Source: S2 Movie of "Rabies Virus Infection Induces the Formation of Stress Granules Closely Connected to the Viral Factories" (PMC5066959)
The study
The authors infect cultured cells, mainly the human U373-MG line, with rabies virus and examine stress granules (cytoplasmic, membrane-less assemblies of mRNA and protein), their relation to Negri bodies (the cytoplasmic viral factories), and the roles of PKR and TIA-1.

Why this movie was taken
It is one of two live-imaging examples following a stress-granule marker during infection. A U373-MG cell transiently expressing G3BP-GFP (stress-granule marker protein, shown in white/grey) is infected with the recombinant virus rCVSN2C-P-mCherry, whose phosphoprotein P is fused to mCherry (red); P locates mainly in Negri bodies. It is a single merged panel, with plain grey margins left and right, from a widefield epifluorescence microscope with a 63X objective, at 37°C. One frame was taken every 1 min; the printed clock gives time post-infection (h:min:s), from 14:41 to 17:58. Scale bar 15 µm.

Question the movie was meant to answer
How is G3BP-GFP distributed in an infected cell, does this change over time, and how does it relate in position to the P-mCherry signal?

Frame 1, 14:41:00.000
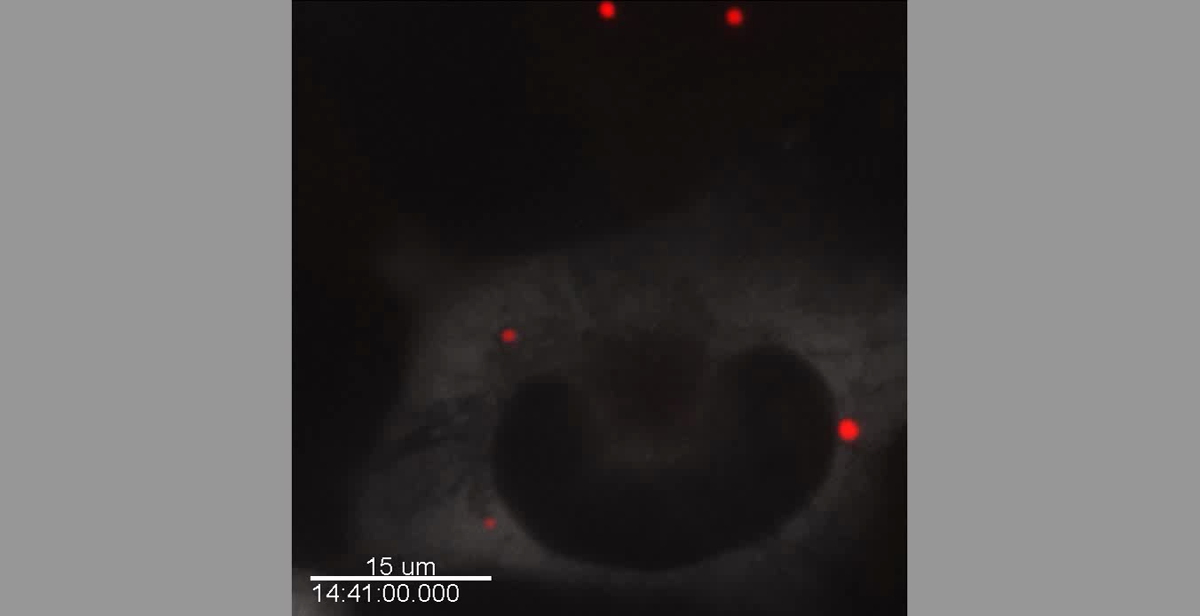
This glioma-derived U373-MG cell is almost 15 h into rabies infection, with viral factories already built but no sign of stress granules. G3BP-GFP spreads diffusely through the cytoplasm without bright foci, and its exclusion leaves the large, kidney-shaped nucleus dark. The dimmer zone in the nuclear hollow is probably crowded with organelles that exclude the protein.

P-mCherry is concentrated in compact, round bodies, as expected for Negri bodies, where P, a polymerase cofactor and nucleoprotein chaperone, gathers with the machinery for viral RNA synthesis. The largest, a little under 2 µm wide, sits against one end of the nucleus; two smaller, fainter ones lie on the opposite side of the cell. Two more lie beyond the visible G3BP-GFP cytoplasm, probably in a neighbour expressing little or no reporter. G3BP-GFP is not visibly enriched in any of these bodies.

In other work, viral RNA sensed by PKR leads to eIF2α phosphorylation; initiation stalls, ribosomes run off, and G3BP binds the exposed mRNA and condenses with it into granules. The diffuse reporter suggests that this assembly threshold has not been crossed, although it does not measure PKR activity or translation. The movie now tests whether G3BP condenses, whether granules persist or dissolve, and whether they form inside, beside or away from Negri bodies.

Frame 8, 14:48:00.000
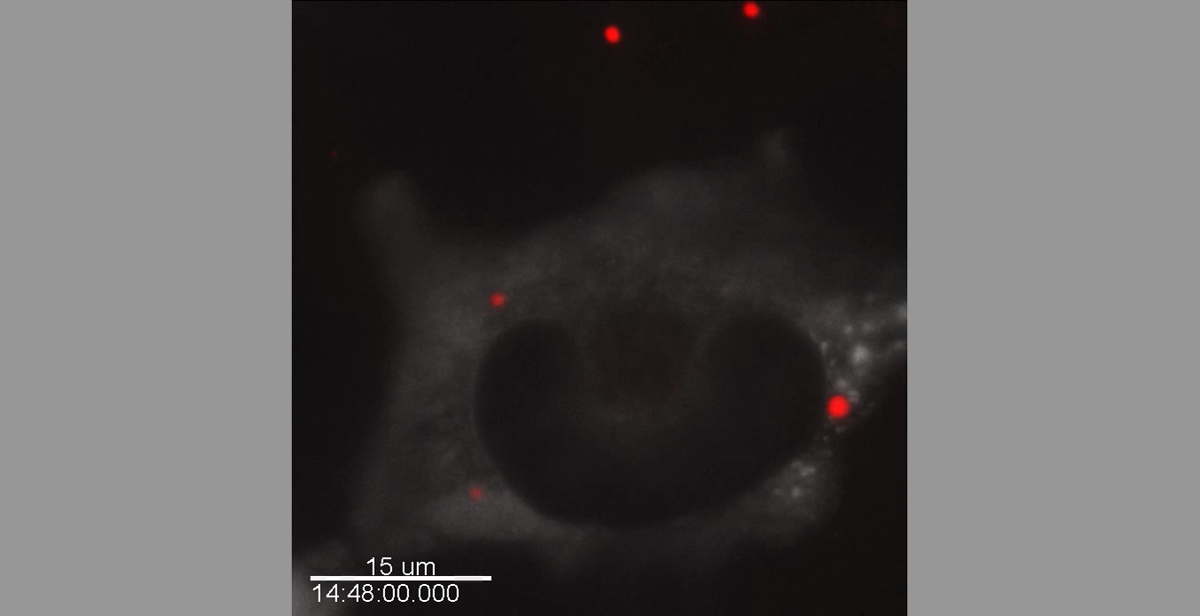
G3BP has crossed its assembly threshold in one part of the cell: stress granules appear abruptly around the nuclear end that holds the largest Negri body. The reporter there was still diffuse at 14:46, showed scattered foci at 14:47, and by 14:48 had brighter spots, the largest about 1 µm wide, with darker cytoplasm between them. That speed fits condensation of existing G3BP and mRNA, with small granules probably growing by recruitment and fusion, rather than new synthesis.

The granules crowd near the Negri body, but G3BP-GFP does not visibly enter it, and P-mCherry does not mark the granules. Cytoplasm around the two smaller Negri bodies remains diffuse, so a viral factory alone does not set the timing. Viral RNA near the large factory may have activated PKR locally. Alternatively, stress is cell-wide and this region, where the cell margin also appears to be drawing in, reached the threshold first.

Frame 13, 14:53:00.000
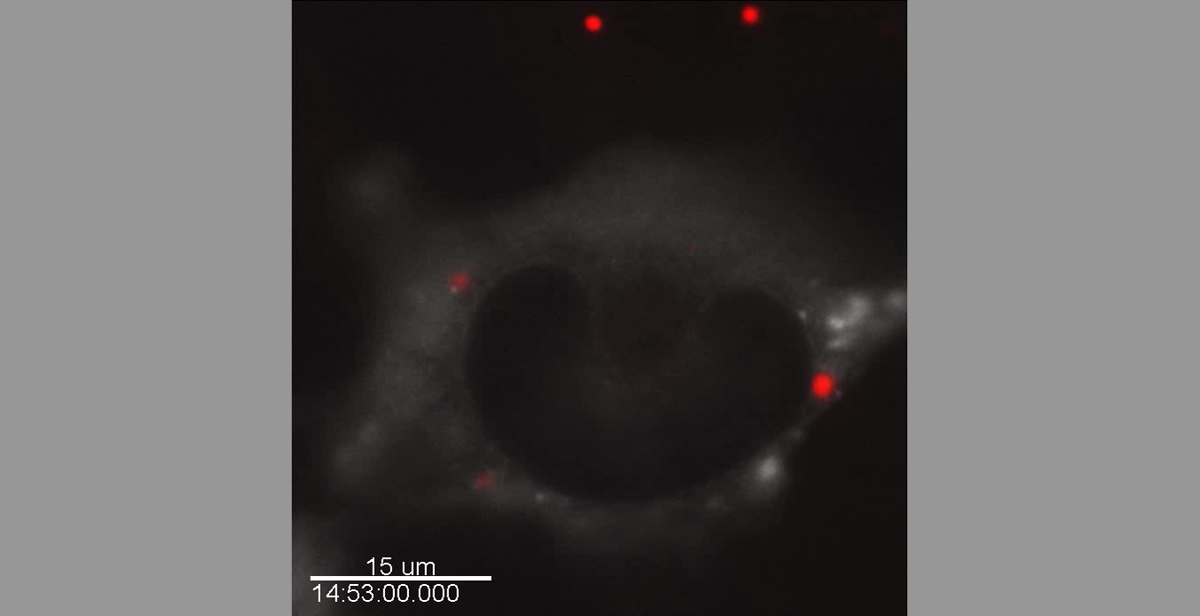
The stress granules are coarsening, and assembly is starting elsewhere in the cell. Below the large Negri body, several small foci became a close pair by 14:49 and a single compact mass, roughly 2 µm wide, by about 14:51. Above it, scattered granules have gathered into a brighter, irregular cluster. This fits collision and fusion of liquid-like condensates, probably with continued G3BP recruitment. The margin's retraction may also be crowding them together, and defocus could blur neighbouring granules into one.

Tiny G3BP foci now also dot the lower nuclear border, and one lies beside the small Negri body across the cell, where the reporter had been diffuse. This spread favours cell-wide stress with regionally different timing over a response confined to the large factory, although viral RNA beside each factory could still seed granules locally. The large Negri body stays compact beside the granules, with no visible mixing of P and G3BP.

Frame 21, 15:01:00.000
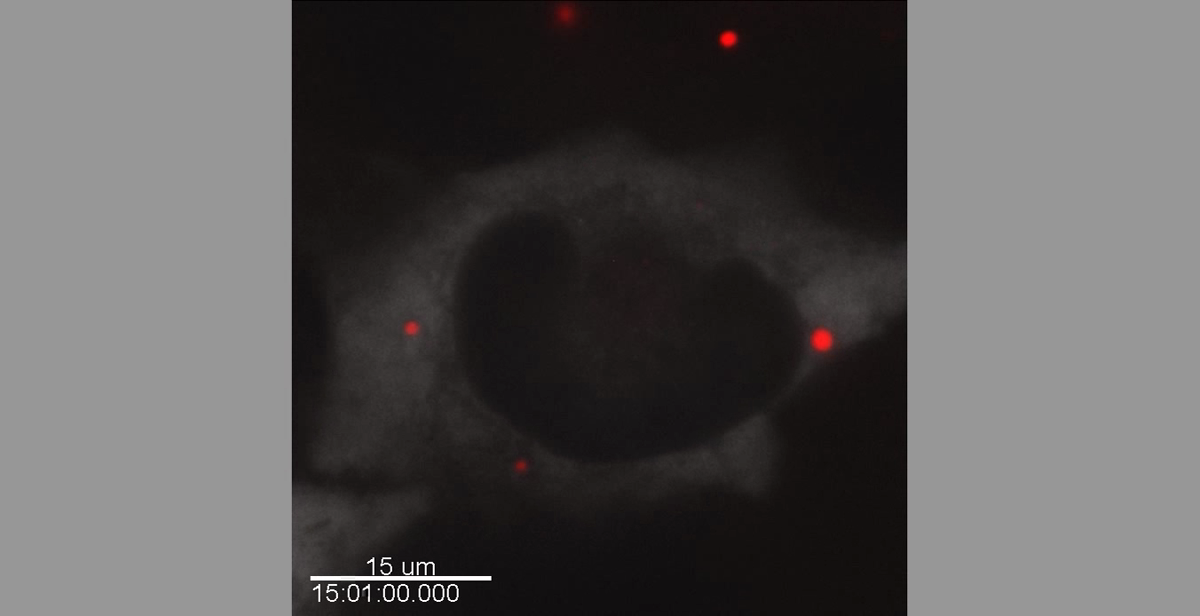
The stress granules dissolve, releasing G3BP back into the cytoplasm while the Negri bodies persist. Assembly first continued its spread: by 14:56 several granules dotted the cytoplasm around and below the small Negri body across the cell, supporting a cell-wide response with staggered timing. Disassembly then dominated. Granules shrank and dwindled by 14:57, only faint remnants survived at 14:58, and none are visible from 15:00, about 13 min after the first appeared. Defocus is an unlikely explanation, because the Negri bodies in this cell stay sharp while the reporter turns smooth.

Such rapid reversal suggests that stalled mRNA is returning to translation, probably as eIF2α is dephosphorylated by GADD34–PP1, although the movie measures neither. The margin below the large Negri body also broadens again, hinting that shape and stress recover together. At 14:56, sharper focus resolved separate granules within the upper cluster, so blur probably exaggerated the coarsening I described earlier.

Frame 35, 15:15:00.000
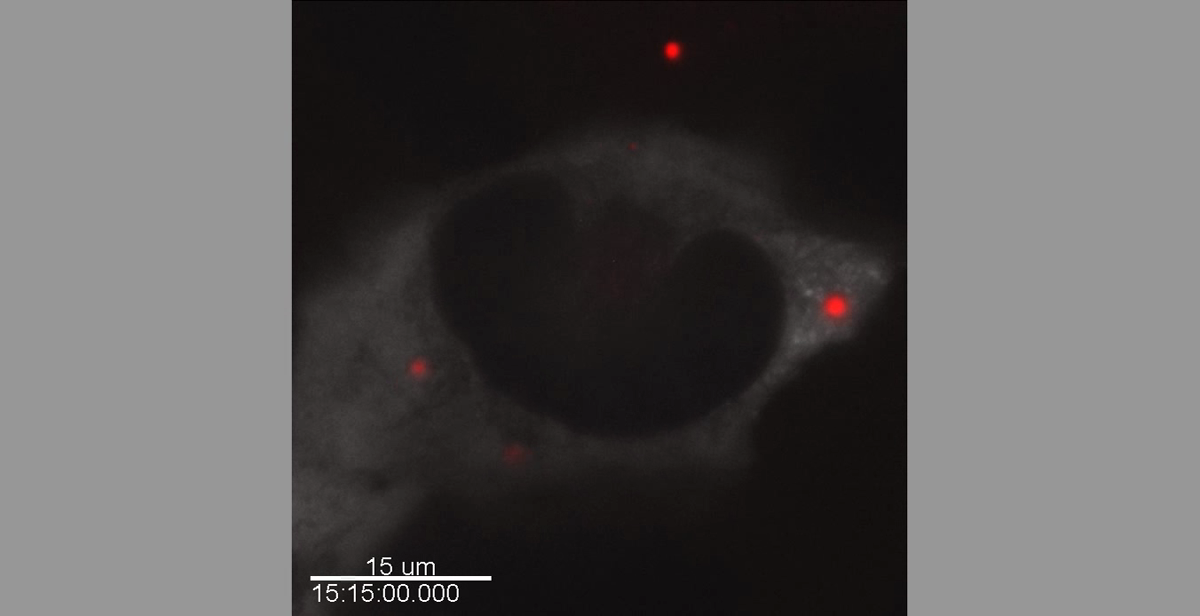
A second round of stress-granule assembly has begun, so the response is recurring rather than a single pulse. After dissolution, G3BP-GFP remained smooth through 15:13. By 15:15 it has condensed into many small foci, mostly well under 1 µm, around the large Negri body and along the adjacent nuclear border, while the rest of the cytoplasm stays diffuse. Infection probably keeps PKR signalling on, while eIF2α dephosphorylation periodically restores translation. Such cycling is known from hepatitis C virus-infected cells, but the movie does not measure these steps.

The same region leads again, even though its Negri body has moved from the nuclear edge to lie about 3 µm away. The foci fill this whole corner rather than coating the factory, and P and G3BP remain separate. The cytoplasmic extension is also withdrawing again, and was already tapering at 15:13, before foci were visible. Retraction may therefore help lower the local assembly threshold, or share a cause with it.

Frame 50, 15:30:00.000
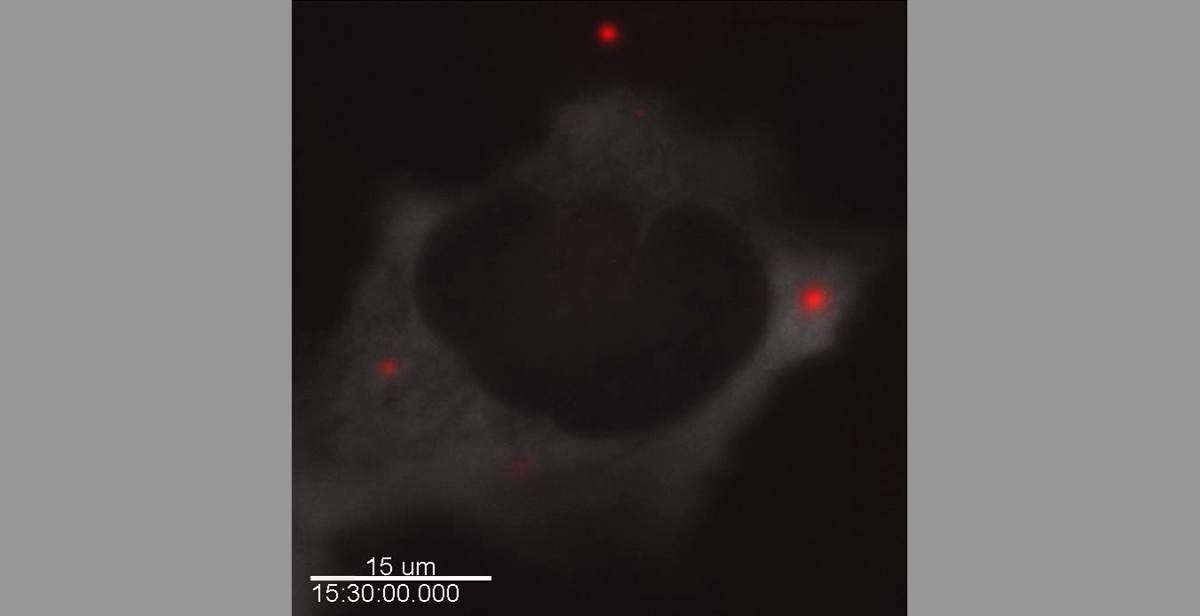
The cell completes a second cycle of stress-granule assembly and dissolution, faster than the first. By 15:17, G3BP has gathered from fine foci into bright clumps, some touching the large Negri body, and the cytoplasm between them has darkened, as expected when a fixed pool condenses. P and G3BP still do not visibly mix. Faint foci follow across the cell near a smaller Negri body at 15:18, about 3 min behind the leading corner. Both regions then clear over the same minutes: only a few remnants survive by 15:20, and the reporter is diffuse everywhere by 15:23, under 10 min after the first foci.

The repeated lag at assembly, followed by shared clearance, supports a cell-wide stress signal with locally different thresholds or timing. Clearance while the viral factories persist suggests that translation recovers despite continuing infection, probably through renewed eIF2α dephosphorylation. Softer focus from 15:25 could hide tiny foci, but at 15:23 the Negri body was nearly as sharp as when remnants were plain at 15:20. By 15:30 the opposite margin has drawn inward without visible granules there, so retraction alone does not appear sufficient for assembly.

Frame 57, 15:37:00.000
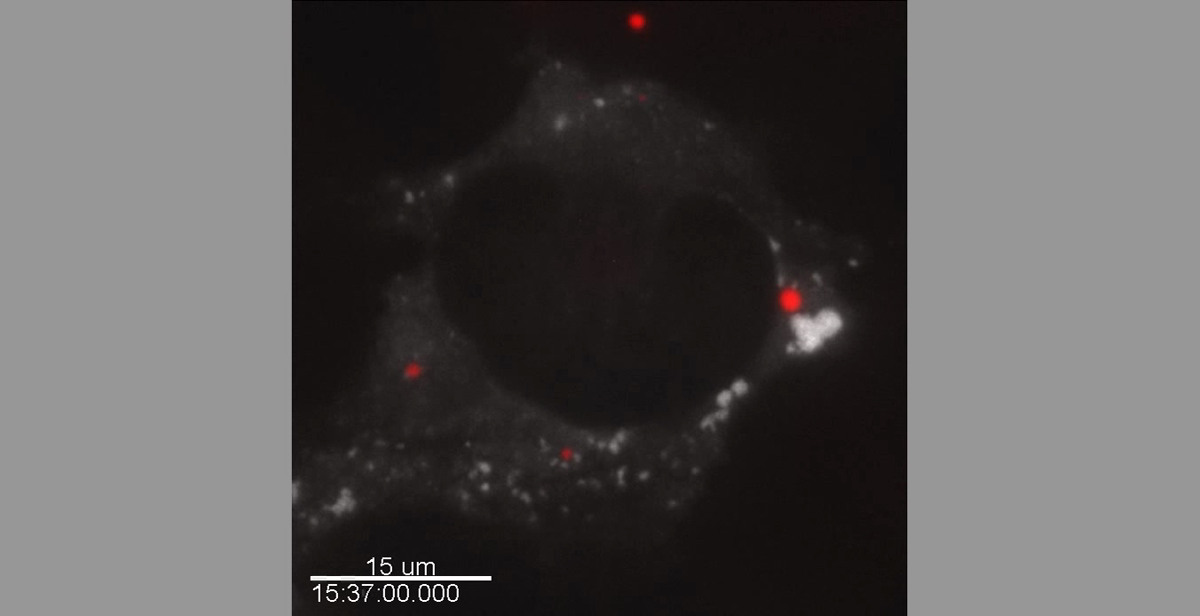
A third round of stress-granule assembly now reaches nearly the whole cell, making it the most extensive so far. Sharp focus at 15:31 shows diffuse G3BP, confirming that the second round had cleared. Fine foci then appear beside the large Negri body at 15:32, along the lower nuclear border at 15:33, throughout the lower cytoplasm by 15:35 and in the upper lobe by 15:36. Onsets at 14:47, about 15:15 and 15:32 suggest recurrent, though irregular, translational arrest.

Where assembly began, granules gather into a lumpy mass about 4 µm across, probably by clustering and partial fusion, while the surrounding cytoplasm dims as G3BP leaves the soluble pool. The mass abuts the large Negri body, now back at the nuclear edge, but P and G3BP remain separate. Many granules lie far from any visible factory, and the small Negri body across the cell has few nearby. This strengthens the case for a cell-wide signal with local differences in threshold; contact with a factory is not required.

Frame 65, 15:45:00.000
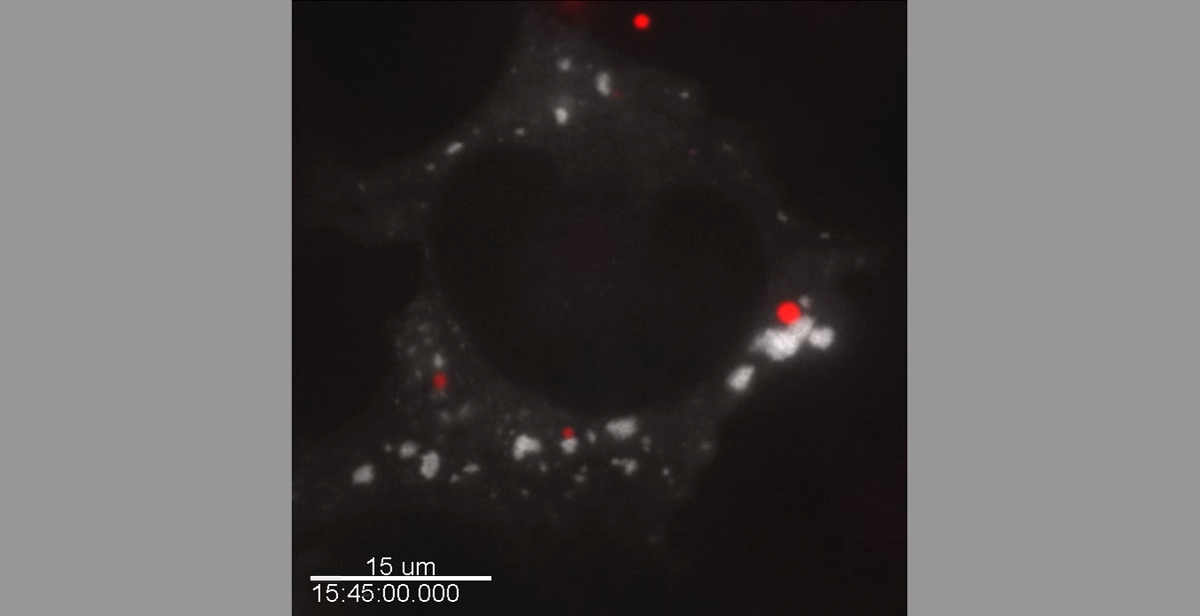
The third round of stress-granule assembly is now in a maturation phase: many fine granules give way to fewer, larger ones, with no sign of the dissolution that ended earlier rounds. At 13 min after onset it has outlasted the second round and matched the first, so translational arrest is probably being sustained longer.

Coalescence contributes directly. The chain of granules along the nuclear border closes into one rod by 15:40 and shortens into a compact body by 15:42, while scattered foci in the lower cytoplasm become clumps 1–2 µm wide. Microtubule-based transport probably aids these encounters, as in other stressed cells. The largest mass rounds up by 15:42, yet is lobed again at 15:45 with one piece nearly separate, suggesting a loosely joined cluster rather than a single fluid drop.

Foci now also surround the small Negri body across the cell, the late region again. Granules touch both the large Negri body and the one at the lower nuclear border, but G3BP and P still do not visibly mix.

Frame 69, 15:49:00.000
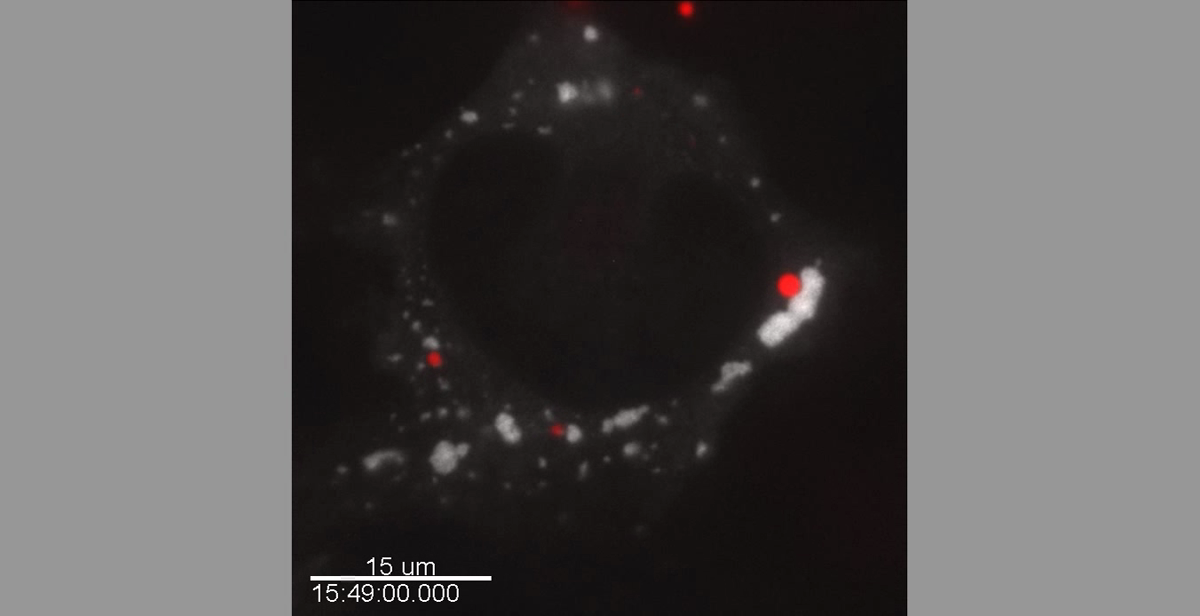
The third round of stress granules has now outlasted both earlier ones, at 17 min from onset, and it is being remodelled rather than dissolved. The mass beside the large Negri body splits into two by 15:46. These stay apart through 15:48, then touch end to end at 15:49, forming a curved chain against the factory. This supports a loosely joined cluster, although overlap in depth could mimic some of the contact.

Granules along the nuclear border stretch as well: one compact body draws out into a thin strip, and its neighbour becomes bilobed, then ragged. Probably motors or cytoplasmic flow pull on them while the narrow space between nucleus and membrane confines them. The large Negri body stays round through this, suggesting that its surface tension restores its shape better.

Foci now line the nuclear border above the small Negri body across the cell, so assembly is still spreading in the late region. Granules move against and around the factories, yet G3BP and P still do not visibly mix.

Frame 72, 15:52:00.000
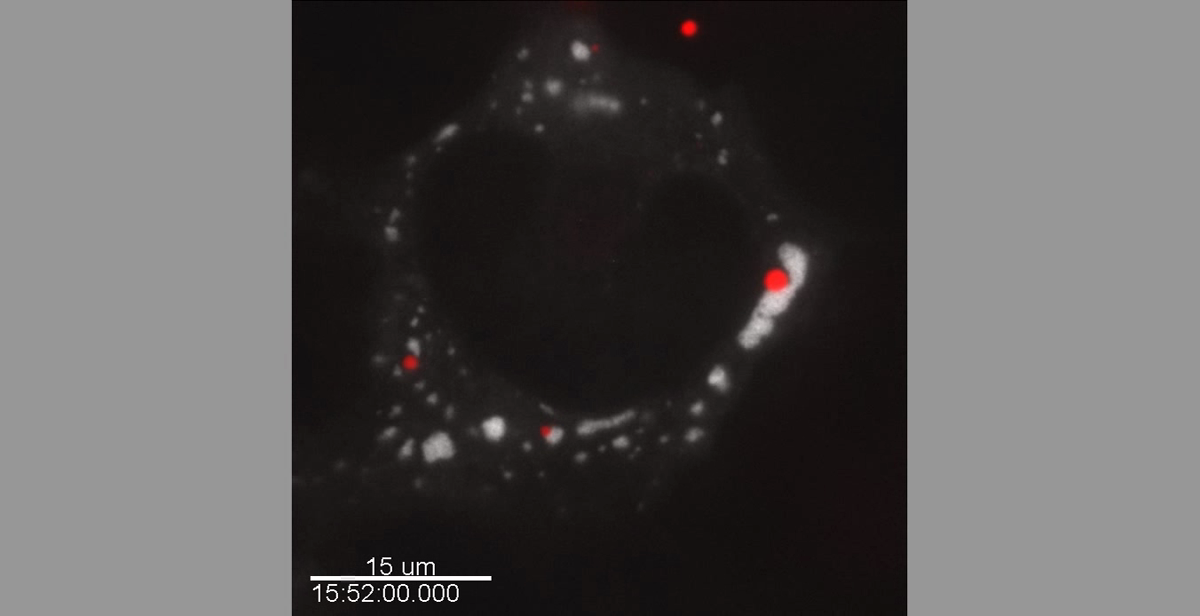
The third round of stress granules persists at 20 min, and their shapes now reveal slow, liquid-like behaviour. The ragged granule on the nuclear border below the large Negri body pulls into a compact body by 15:50, leaving a smaller piece beside it, and the bilobed granule in the lower cytoplasm is nearly round by 15:52. Relaxation over minutes fits a viscous condensate with surface tension, so the raggedness I described earlier was at least partly reversible.

Confinement or pulling appears to win elsewhere. The two masses beside the large Negri body blend into one band by 15:51, which is about 9 µm long but notched again at 15:52, so fusion remains incomplete. A strip under the nucleus also stays thin. Fine foci are sparser across the cell, probably through coalescence, although some may have moved out of focus.

The band now curves around the large Negri body, which remains round. The slight overlap there and at the lower nuclear border could be stacking in depth; G3BP and P still form distinct bodies, suggesting contact without mixing.

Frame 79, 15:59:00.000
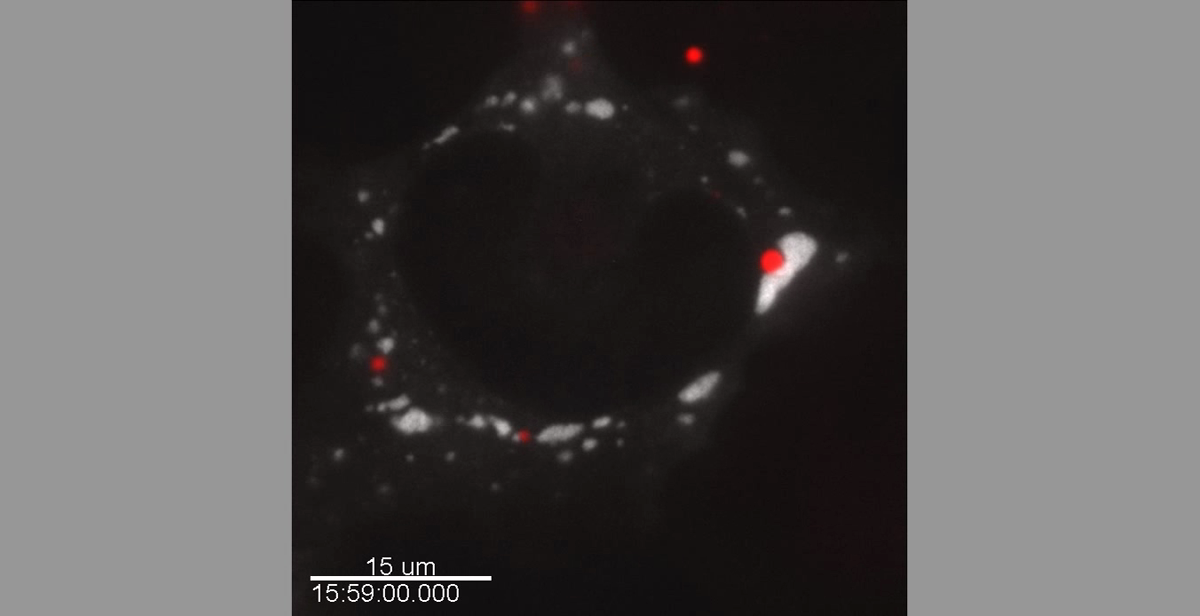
The third round of stress granules persists at 27 min, and fusion is now more complete. The notched band beside the large Negri body becomes continuous by 15:54, then shortens from about 9 to 7 µm and thickens into a smooth wedge by 15:59. Below it, two granules meet and become one by 15:55. A pair above the factory appears to do the same by 15:57. The thin strip under the nucleus breaks up by 15:53, and its material gathers into thicker bodies, so its stretched shape was not fixed.

Surface tension still competes with confinement: the newly merged lower granule is compact at 15:57 but drawn out to about 3.5 µm at 15:59, probably squeezed between nucleus and membrane. The wedge likewise narrows along the nucleus and broadens into the base of the cell extension.

The large Negri body stays round, nested in the wedge. The factory at the lower nuclear border no longer overlaps its granule by 15:55 and now sits between granules, supporting contact without mixing.

